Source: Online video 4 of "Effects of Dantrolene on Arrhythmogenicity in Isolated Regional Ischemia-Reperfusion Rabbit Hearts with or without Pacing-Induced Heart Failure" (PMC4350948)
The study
The authors tie off a coronary branch in rabbits for 30 min, reperfuse for 15 min, then remove the heart, perfuse it with Tyrode's solution at 37°C and optically map it to test what dantrolene (10 µM) does to its electrical behaviour and arrhythmias. Some rabbits first had heart failure induced by pacing.

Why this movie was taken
It follows ventricular fibrillation (VF), induced by rapid pacing, in a non-failing heart during dantrolene infusion. One panel shows the left ventricular epicardium, about 25 × 25 mm, including part of the reperfused zone, whose border is not marked. Colour is the fluorescence change at each pixel: red, depolarization; blue, repolarization. The signal is probably membrane voltage (RH237), though calcium (Rhod-2) was also recorded. Cytochalasin D reduces motion. Acquisition was 269 frames/s (about 3.7 ms each); no clock or scale is printed, and the movie's frame interval is not stated.

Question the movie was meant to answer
How do waves travel across the mapped surface during VF under dantrolene, and does their pattern change with time?

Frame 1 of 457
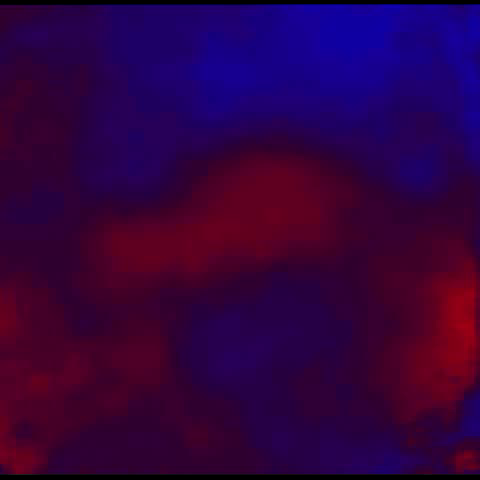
The sheet of ventricular muscle under the left ventricular epicardium is fibrillating, with neighbouring regions in different phases of the action potential at the same instant. Normally, sodium current fires each myocyte, gap junctions pass the depolarization on, and one orderly wave crosses the ventricle; refractoriness behind it prevents immediate re-excitation. In VF, waves break where they meet tissue that has not recovered, and the broken ends can turn and re-enter. Ischemia-reperfusion favours this in other work by slowing conduction, making recovery uneven and promoting calcium leak through ryanodine receptors. Dantrolene stabilizes those receptors, so the experiment asks how waves travel with that leak probably reduced.

Here a depolarized band about 13 mm long and 4–5 mm wide lies mid-field, between a broad, well-repolarized region and a smaller, partly recovered one. A separate, stronger depolarized patch reaches one edge of the mapped area, and weaker ones lie near the opposite edge. At least two activations therefore seem to share this surface, although they could join beyond the field or deeper in the wall. The band's intermediate signal could mean muscle still firing or already recovering, so one frame cannot give its direction or show re-entry.

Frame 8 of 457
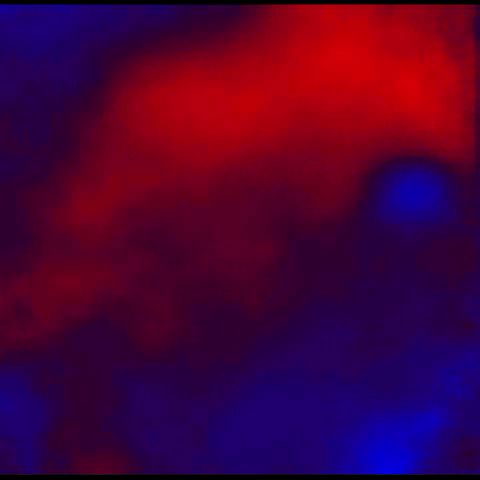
The fibrillating muscle is carrying an advancing front: the mid-field band pushes into the broad repolarized region while the patch at the field's edge travels up alongside it. The two fuse into one arc across most of the mapped width. The band was therefore still exciting tissue, and its margin facing the recovered muscle was a leading edge. Depolarization grows stronger as it enters this region, probably because rested myocytes have more sodium channels available. Behind the arc, muscle repolarizes, with the deepest recovery near the opposite border.

One island about 4 mm across, already partly repolarized, becomes more so as the front passes on both sides and joins beyond it. Refractory or poorly coupled muscle may be blocking conduction there; a local recording effect is also possible. The wave bends around the island, but no complete turn is visible, so re-entry is unproven. Without the frame interval, conduction velocity cannot be calculated.

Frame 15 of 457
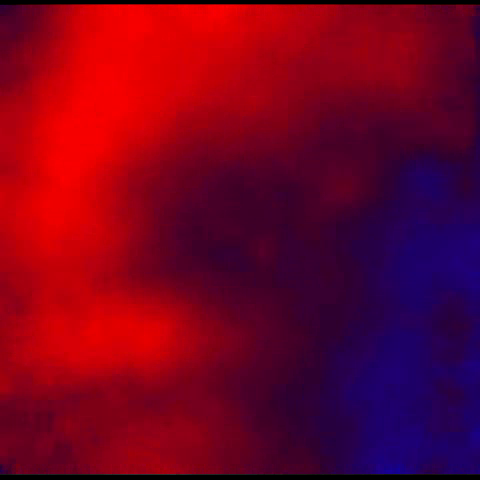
The wave finishes sweeping the recovered muscle ahead of the arc and begins to bend back at its trailing limb. That limb strengthens and extends to the field's edge, while the muscle enclosed by the arc repolarizes and the part activated earliest fades. At the limb's free end, depolarization hooks toward the interior, reaching about 10 mm from the edge, then brightens with little further advance. Muscle near the hook may still be too refractory to fire fully, or the strongly curved tip may supply too little current to excite it.

The resulting C around recovering muscle is what an early re-entrant turn would look like, but the circuit has not closed. A separate activation also entered from the adjacent border and merged with the hook, so part of the apparent turn could be fusion or breakthrough from deeper muscle.

The repolarized island never fires visibly. It weakens and blends into the recovered region around it, so lasting block there remains unproven.

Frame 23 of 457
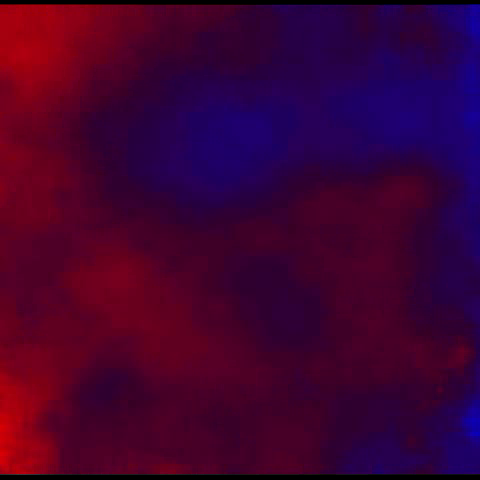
The fibrillating muscle is now recovering where the arc had fired, while a much weaker depolarization spreads through the region it enclosed. The upper arc repolarizes from its interior outward, so its remaining signal withdraws to one corner. Meanwhile the hook fades, but faint depolarization appears beyond it and then extends across the mid-field into muscle that had been well repolarized. The hook was therefore probably not fully blocked, although a faint patch already lay ahead of it, so breakthrough from deeper layers could contribute.

The weak signal probably reflects incompletely recovered sodium channels, poorly synchronized firing through the wall, or passive current from neighbouring muscle. Its upper margin now borders the freshly recovered arc. Invasion there would complete the suspected re-entrant turn, but it has not happened yet.

A stronger depolarization also builds at the field's edge beside the old hook. It is probably another wave arriving from outside the mapped surface.

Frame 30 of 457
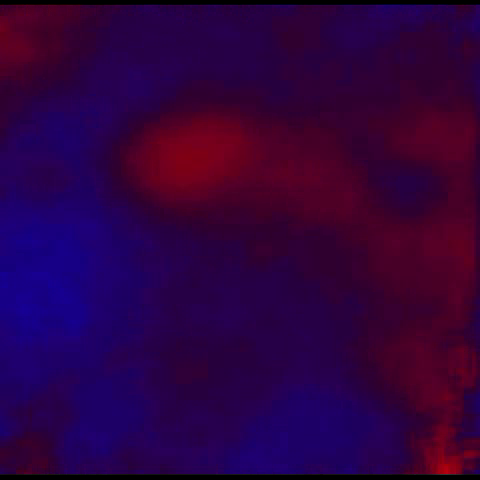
The fibrillating muscle now re-excites part of the zone where the earlier arc had recovered. The weak mid-field depolarization advances into it while the muscle behind repolarizes, so the diffuse signal narrows into a moving arc. This favours a propagating wave over purely passive current.

One end of the arc then depolarizes strongly over about 7 × 5 mm, in the pocket that had been well repolarized, probably because those myocytes had regained more sodium channels. It brightens nearly in place, so conduction may be slowing against less recovered muscle beyond, although breakthrough from deeper layers would look similar. The other limb reaches the field's edge and depolarizes there too.

A mid-field band beside an edge activation is nearly the arrangement of the first few frames, about 25 acquisitions earlier. The wave has thus been followed almost all the way around a mid-field pivot, along the top, down one side, back through the hook and across the middle, which is good evidence for a re-entrant turn. The mid-field link was weak, so breakthrough there could still have relit the muscle. The strong depolarization beside the old hook, earlier read as a probable incoming wave, faded without invading far. The muscle along that side is now the most repolarized, and probably ready to be excited again.

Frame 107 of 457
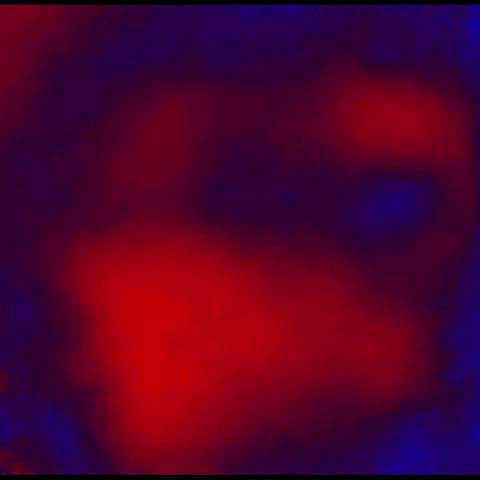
The ventricle is still fibrillating, but the orderly turn seen earlier has broken up, and muscle that has just recovered is re-excited over a wide area at once. Since the previous note, the mid-field arc joined the edge activation, swept across the top and down the opposite side, hooked back and crossed mid-field a second time. The same path was therefore used in successive cycles, which makes re-entry around a mid-field pivot likely for about two turns, roughly until frame 60. The next arcs appeared in separate pieces, probably as waves met unevenly recovered muscle or arrived from deeper layers.

Shortly before this frame, a depolarized patch joined a second activation from one corner and became a strong band along that border, where muscle had been judged ready to fire. As the band faded, the muscle beside it recovered, and an area about 17 × 11 mm then fired within about four acquisitions of weak patches appearing. Breakthrough or rapid spread through recovered myocytes could explain it. A depolarized ring now partly surrounds a less depolarized centre, but no front was seen circling it.

The small spot, the same one as the earlier island, has since fired strongly and recovered deeply, so lasting conduction block there is unlikely. Its large swings could partly be a local recording effect.

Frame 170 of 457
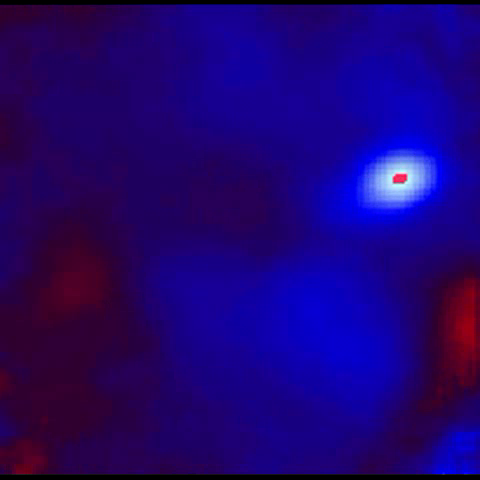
The fibrillating muscle now fires and recovers as a broader, more coherent sheet, whereas the earlier frame showed separate activations in different phases. In the latest cycle, depolarization begins around the small high-amplitude spot and nearby mid-field, spreads over nearly 90% of the surface, and ends strongest in well-recovered muscle along the opposite border. Repolarization follows in roughly the same order, leaving almost no depolarization now. More complete recovery probably let myocytes fire together through the wall, because muscle across the field waited longer for this activation than in the first cycles. No re-entrant turn appears in this cycle; the wave may come from outside the field or from deeper layers. One organized cycle does not show that VF is ending, or that dantrolene caused the change.

A separate patch at the border nearest the spot fades and then strengthens, so another wave may be entering recovered muscle, or that strip simply recovers late. Before this cycle the spot stayed strongly depolarized for about 20 frames while nearly all the muscle around it recovered, and it now sits in off-scale repolarization. Neither lasting block nor ordinary local firing fits that, so a local recording effect is likely.

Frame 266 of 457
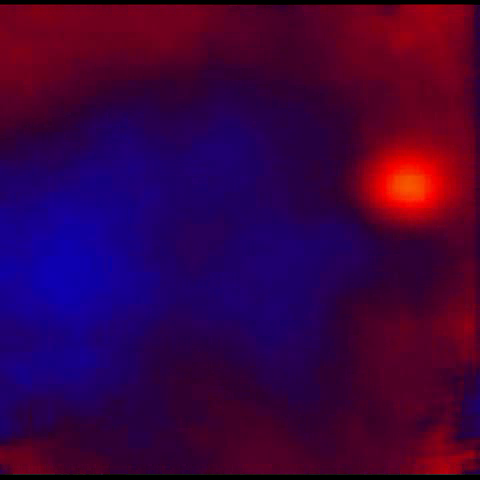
The fibrillating muscle carries one broad wave per cycle, and its latest path looks like a re-entrant turn again, now in the opposite sense to the early one. Of the three waves since the previous note, the first two entered from one side and its upper corner and swept across the surface. Depolarization from the second then continued down the opposite side, appeared weakly low in the field, and was followed by strong firing in the well-recovered muscle where that wave had begun. The new front sweeps across the top and down the opposite side, while a second limb runs down the side where firing began. That is about one full turn around partly refractory muscle. The link low in the field is weak, so a wave from outside the field or from deeper layers could still explain it.

Repolarization follows from the side that fired first, which is again the most recovered muscle, with fading depolarization around it and weak depolarization back near the starting region.

The high-amplitude spot stays repolarized as the front passes around it and peaks only as neighbouring muscle recovers. Poorly coupled, late-activating muscle is possible, though a local recording effect remains likely. Dantrolene's role cannot be judged without a control.

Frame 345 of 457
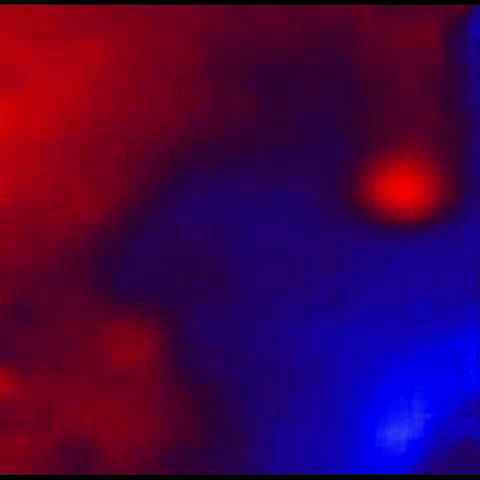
The ventricular muscle still carries one broad wave per cycle, but waves now appear to spread outward from a patch rather than run around a circuit. The wave before this one already grew from a small patch low in the field. In the latest, depolarization arises low in the field while nearly all other muscle is well repolarized, becoming a patch about 10 mm across almost within one acquisition. It extends quickly to one side, then advances as an arc to the opposite corner, firing most strongly there. Breakthrough from deeper layers or a focal source would fit, though weak signal at the nearby border allows entry from outside. This weakens the circuit suggested at frame 266.

The front moves toward the far corner at a fairly steady 1.2 mm per acquisition, about 0.3 m/s if acquisitions are 3.7 ms apart, so conduction meets no visible block. It lags briefly above the starting patch before that part catches up. Recovery starts near the origin, so muscle there is ready to fire again while the far side remains depolarized.

The high-amplitude spot depolarizes with the front, dims, then brightens as neighbours recover. Late activation alone cannot explain that, so a local recording effect is more likely.

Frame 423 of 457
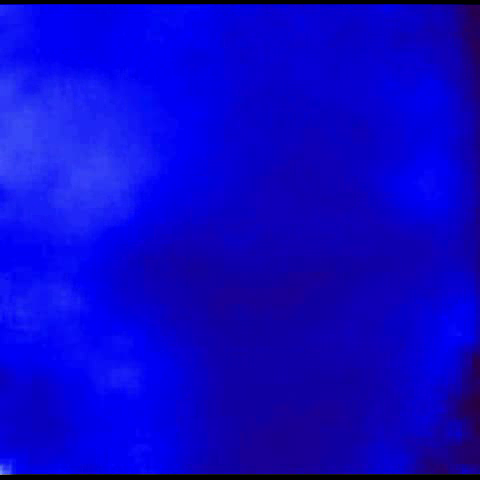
The mapped ventricular muscle has gone electrically quiet: nearly every region is repolarized at once, whereas a broad depolarization still occupied one side in the previous frame. The last wave finished crossing the surface, faded toward the upper border and corner, and nothing followed it. For nearly 70 frames no wavefront has entered or crossed, longer than any earlier gap between activations, so VF has probably stopped, at least here. Fibrillation persists only while some wave keeps finding excitable muscle. With mostly one broad wave per cycle since frame 170, there were few others to restart activity once that wave ended or left. Why no new wave arose is not seen, and a pause or activity outside the field remains possible.

The muscle keeps repolarizing for some time after firing ends, then holds steady, as resting cells would. The deepest signal lies along the side that fired strongly at frame 345, probably reflecting larger optical amplitude there. The high-amplitude spot stays depolarized about 15 frames after its neighbours have recovered, then joins them; with a border patch it now only waxes and wanes, consistent with noise or slight residual motion. Dantrolene may have favoured termination, by reducing calcium leak or altering recovery, but VF can end spontaneously and this movie has no control.

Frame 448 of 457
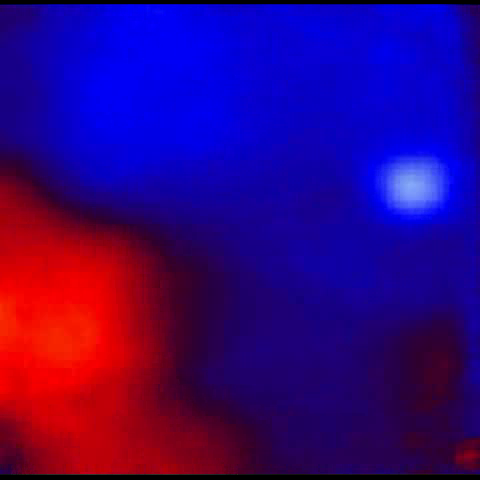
A new wave now excites the resting muscle, ending the electrical silence. Depolarization first forms a strip along one border near a corner, then quickly becomes a strong sheet about 16 mm long, reaching roughly 8–12 mm inward with a smooth front. That fits nearly fully recovered myocytes with available sodium channels, conducting without visible block. The wave probably entered from outside the field or from deeper layers; the surface itself gave no sign of a lingering circuit.

A weaker depolarization appears near the opposite border before the main front gets there, so a second arrival or breakthrough is likely. The high-amplitude spot repolarizes further while muscle elsewhere fires, again favouring a local recording effect.

The quiet at frame 423 was therefore only a pause on this surface. One organized wave after it could be the first beat after VF ended, or fibrillation returning from elsewhere; only later cycles could tell.

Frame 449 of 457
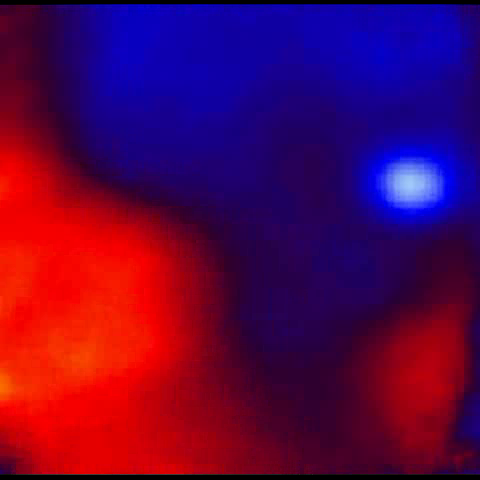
The resting muscle is now being excited from two sides. The main wave advances about 2–3 mm along its central front, and its signal strengthens behind the front as more of the wall depolarizes. It reaches faster along the border where it began, where weak depolarization now extends to the far corner. That limb is probably more than conduction within the surface layer: muscle outside the field or deeper in the wall may be firing alongside it.

The faint depolarization near the opposite border has grown into a distinct patch about 8 × 5 mm, still separated from the main front by less depolarized muscle. This strengthens the case for a second arrival or breakthrough, as an organized beat reaching the epicardium at several sites would also produce. Muscle between the two, and much of the remaining field, has lost some of its repolarized signal, probably from early depolarization in deeper layers or optical blurring. The high-amplitude spot again moves the opposite way.

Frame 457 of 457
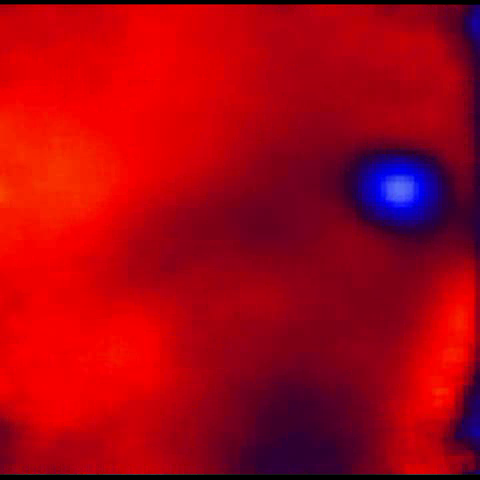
The whole mapped muscle has now fired together and entered a shared plateau. The main front and the second patch grow toward each other and merge within about three frames, with no block and no surviving repolarized region except the spot. The far muscle loses its repolarized signal broadly before the front arrives, then depolarizes over more than 10 mm in two frames, after advances of only a few millimetres per frame. Surface conduction alone is therefore unlikely; activation from deeper layers probably contributes.

Depolarization then fades slightly, first low in the field and across the middle. Only about five frames have passed, roughly 20 ms if each is one acquisition, so this is probably early repolarization, which transient outward potassium current drives (PMC5350179), not the end of the action potential. One border strip strengthens late, as it did in earlier cycles, from delayed local firing or residual motion. The spot mirrors its surroundings, most repolarized when they are most depolarized, strongly supporting a local recording effect.

This resembles an organized beat after VF stopped, and the authors describe this recording as VF converting to sinus rhythm, but the movie ends before another cycle. Overall, turning and separate waves gave way to one broad wave per cycle, a pause and this activation; dantrolene's role remains untested here.

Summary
Ventricular myocytes fire by sodium current, pass depolarization through gap junctions, and must recover before firing again. Fibrillation persists only while some wave keeps finding recovered muscle. No clock is printed. Of the 457 frames, 28 repeat the one before; if each distinct frame is one 3.7 ms acquisition, the movie lasts about 1.6 s.

In frames 1–60, waves fused, bent and followed nearly the same path around a mid-field pivot for about two turns, with weak firing where recovery was incomplete. They then broke into separate pieces. By frame 170 the muscle fired mostly as one broad wave per cycle. Across the field, the median gap between activations rose from about 25 acquisitions early (roughly 93 ms) to 37, fell to 30, then rose to 38 (roughly 140 ms) before the last VF wave, near frames 315–331. Muscle repolarized more deeply between the later activations.

Apart from one small spot, the surface stayed without depolarization from about frame 355 to 443. From frame 444, activation arrived at one border, then at a second site; the two merged and brought almost all the muscle into a shared plateau. VF had probably stopped. The authors describe this recording as conversion to sinus rhythm, but the movie shows only one beat.

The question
The movie answers this largely. Waves first turn around a mid-field pivot (until about frame 60), then appear as broken or separate activations (60–135). From about frame 140 they are mostly single broad waves: one turns the opposite way for about one cycle (218–253), and later ones spread outward from a patch (271–345). Activity then pauses and a near-global activation follows (444–457). The pattern clearly becomes slower and more organized, though not in even steps.

Re-entry is likely in the early turns, but their mid-field link is weak, so breakthrough from deeper layers cannot be excluded. The last VF wave crossed the surface at about 1.2 mm per acquisition, roughly 0.3 m/s if the assumed timing holds. The authors' other three videos were also recorded during dantrolene, so none is a drug-free control, and the movie cannot show whether dantrolene caused the change. In pigs, resuscitation rates after dantrolene did not differ significantly from saline (PMC5241655).

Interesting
1. Activation intervals lengthened across the field over the last cycles, and at one border reached about 44 acquisitions before the pause. Longer refractoriness, a growing circuit or a slowing source could each leave too few waves to sustain VF. In patients, self-terminating VF is also more regular and slower than sustained VF (PMC7538856). The lengthening is clear; its cause is not. Measure intervals and action potential duration in repeated episodes with and without dantrolene.

2. In the final activation, muscle fired at two sites, and the main front advanced about 2.8 mm per acquisition, over twice as fast as the last VF wave, before far muscle depolarized faster still. This suggests breakthrough from Purkinje fibres or deeper muscle, as in an organized beat. I am moderately sure. Add endocardial and transmural electrodes plus an ECG, and record longer.

3. One 4 mm spot often stayed depolarized after its surroundings recovered or moved opposite to them, mirroring them in the last beat. A spot in the same place also moves out of step in the authors' other non-failing recording (video 3), apparently of the same heart. A recording effect is most likely, perhaps from low baseline fluorescence or residual motion; I am fairly sure it is not ordinary late firing. Check raw fluorescence, use ratiometric imaging or a microelectrode, then examine histology for injury.

